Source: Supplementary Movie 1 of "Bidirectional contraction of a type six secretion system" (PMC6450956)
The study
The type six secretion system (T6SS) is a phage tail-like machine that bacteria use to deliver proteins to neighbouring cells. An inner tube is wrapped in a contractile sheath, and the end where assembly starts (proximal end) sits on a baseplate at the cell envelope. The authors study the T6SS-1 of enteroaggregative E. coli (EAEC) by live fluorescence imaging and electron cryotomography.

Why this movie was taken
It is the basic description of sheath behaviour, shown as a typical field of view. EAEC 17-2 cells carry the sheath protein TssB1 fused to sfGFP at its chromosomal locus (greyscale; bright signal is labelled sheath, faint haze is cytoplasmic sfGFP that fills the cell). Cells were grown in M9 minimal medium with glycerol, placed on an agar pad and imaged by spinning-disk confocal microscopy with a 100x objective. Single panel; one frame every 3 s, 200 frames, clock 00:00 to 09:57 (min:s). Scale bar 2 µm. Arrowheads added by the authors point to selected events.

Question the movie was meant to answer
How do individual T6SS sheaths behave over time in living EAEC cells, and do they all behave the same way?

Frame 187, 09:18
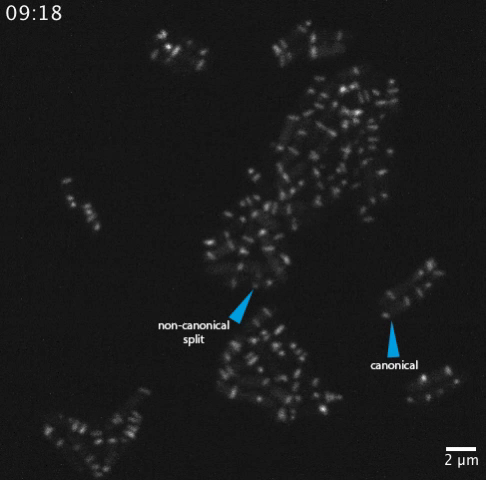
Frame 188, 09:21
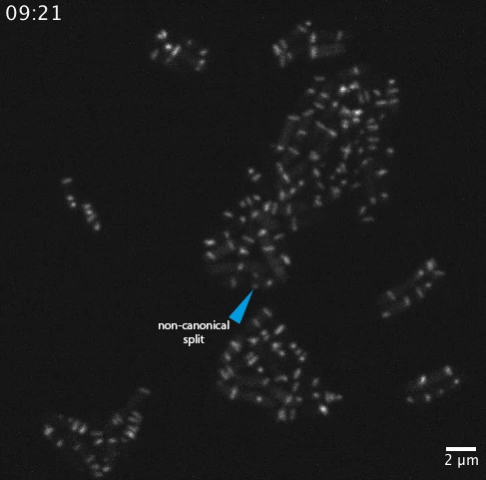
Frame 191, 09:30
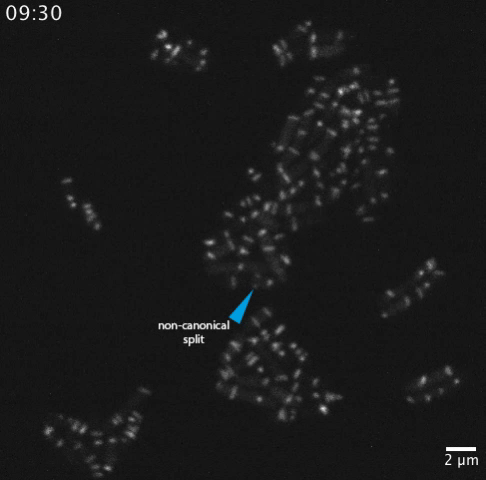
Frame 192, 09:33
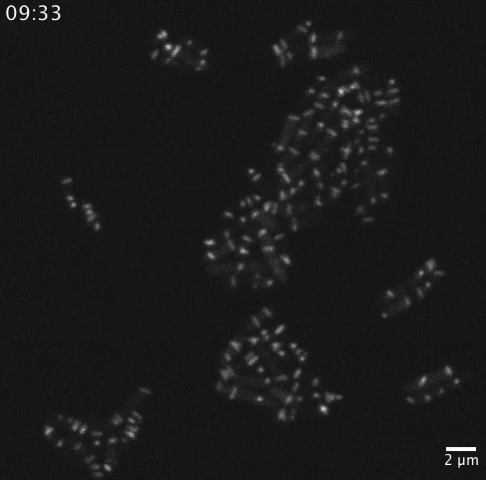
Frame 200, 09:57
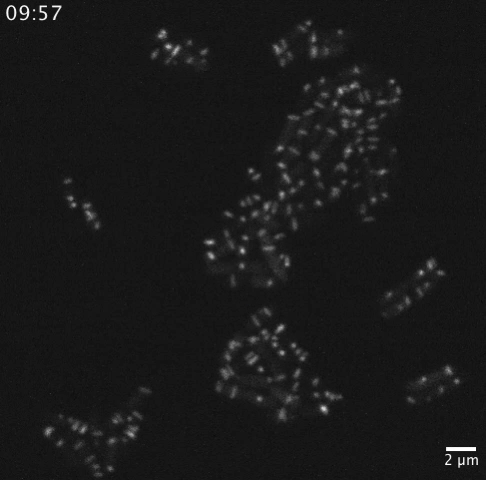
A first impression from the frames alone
One extended sheath is replaced in one frame by two compact pieces, one at each end. The sheath is a single rod at 08:48. At 08:51 it is two brighter spots about half a micrometre apart, with the middle near haze level. Both stay at their own ends while they fade. The usual cycle has one contracted product on the baseplate. Two products imply that both ends were held and the polymer broke between them. Whether such a break can still push the Hcp tube is unknown, so this may be a futile shot or a weaker one. The authors label the event; its mechanical meaning is open.

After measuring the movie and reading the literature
One bacterial spring snaps toward both cell sides
A single rod-shaped bacterial injection machine that spans the cell is replaced within one 3-second frame by two compact pieces, one at each wall, an event this paper already describes, counts and partly explains.

What cannot be tested comes first: this rod's birth is not filmed, neither end is labelled, and 3 s frames cannot order breakage and contraction. The event itself is plain. The rod at the arrowhead is even at 08:48 and replaced at 08:51 by two spots 0.63 µm apart, with the middle at haze level. The spots hold near-equal shares, stay at their own sides and fade over about 50 s. Total signal rises by 9-19%, depending on background. Focus, drift or a spliced frame do not explain it.

All 3 labelled splits in Movie 2 behave alike at the switch, so 4 of 4 show one peak becoming two, with smaller share 0.36-0.49 and signal roughly kept. In one of these four, the pieces soon leave the original axis, so 'both stay at their own ends' holds for this event and is not a rule.

Did one sheath break? Kept signal cannot decide, since two overlapping sheaths would keep it too, and a second sheath did lie here earlier and compacted alone around frame 101. Signal per unit length is 132 before the split against 126 for the canonical rod, but that same canonical rod read 173 earlier, equal to this site at frames 71-78, and another rod read 193. Density is therefore only compatible with one sheath. The rod also lost 17% of its signal and narrowed around frames 149-158, unexplained. The stronger support is the authors' own: 3 of 3 kymographs in Fig. 1c grow from one point and then split. I put one sheath at about 85% for this rod.

The event is the paper's own finding. Splits are 16.6% of 593 events and drop to 3.4-3.8% when TssA1 is truncated or tagA deleted, so the comparison that the first reader proposed was already made. V. cholerae is reported as canonical only (caption); I could not verify that in the small movie, and my detector failed on the non-contractile movie. The authors discuss the distal cap as a possible trigger and leave tube fate open; PMC6745524 also says that secretion is unproven.

A broken sheath held at both ends is thus well supported, whereas tension, futile shots or weaker shots are untested. What I add is a rough signal budget and break position in four author-selected examples, biased toward central breaks. The next step is to measure break position in all splits with a labelled baseplate. As a discovery this scores low.

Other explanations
1) Two overlapping parallel sheaths of opposite polarity contracting within the same 3 s: about 9%. For: a second sheath did overlap here earlier; kept total signal does not exclude this; single-rod density varies (126-193), so density does not exclude it; unexplained 17% fall and narrowing at f149-158. Against: needs coincidence within 3 s, repeated in 4 of 4 splits; Fig. 1c kymographs show one origin. 2) Two half-length sheaths end to end, one from each wall: about 4%. Not excluded for this rod (birth unseen); against it as a rule, Fig. 1c. 3) Loss of the middle without contraction: about 1%; the ends brighten as the middle empties. 4) Focus, drift, splice or display artefact: <1%. 5) Mechanism within the main reading: distal cap actively triggers contraction (authors' suggestion) versus passive rupture with a tethered distal part; the movie cannot tell.

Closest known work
PMC6450956 (source, opened): the same event, labelled, plotted and counted. What is left as new is only a rough intensity budget and break position in 4 selected splits. PMC6745524 (passages read), the nearest other paper: restates that part or all of the sheath contracts toward the distal end in E. coli, up to one third of events, with secretion not shown; cites bending and breaking without tagA (Santin 2018, not opened). PMC7896307 (passages read): cites breaking of overlong sheaths without TagA; different genotype, no paired two-ended contraction in those passages. PMC7545191 (searched within): only cites the source for these words. PMC5511345: no match for the breakage words searched.

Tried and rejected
Summed signal as a test of one versus two sheaths: rejected, as two sheaths would also keep it. Linear density: kept only as compatible, because the canonical rod gives 126 or 173 depending on time and the opposite rod 193. Fixed late-haze background overstated a fall in rod signal at f149-158; with flank background a 17% fall remains. Automatic event detector gave 653 'events' in the non-contractile Movie 5, which has noisier and differently scaled display, so it is not valid as a negative control there; this also weakens its use for the f178 event count. Canonical product ratio not used: the product left the box (1493 after 2374). Movie 6 rod plus spot near f240 could not be followed as a split.

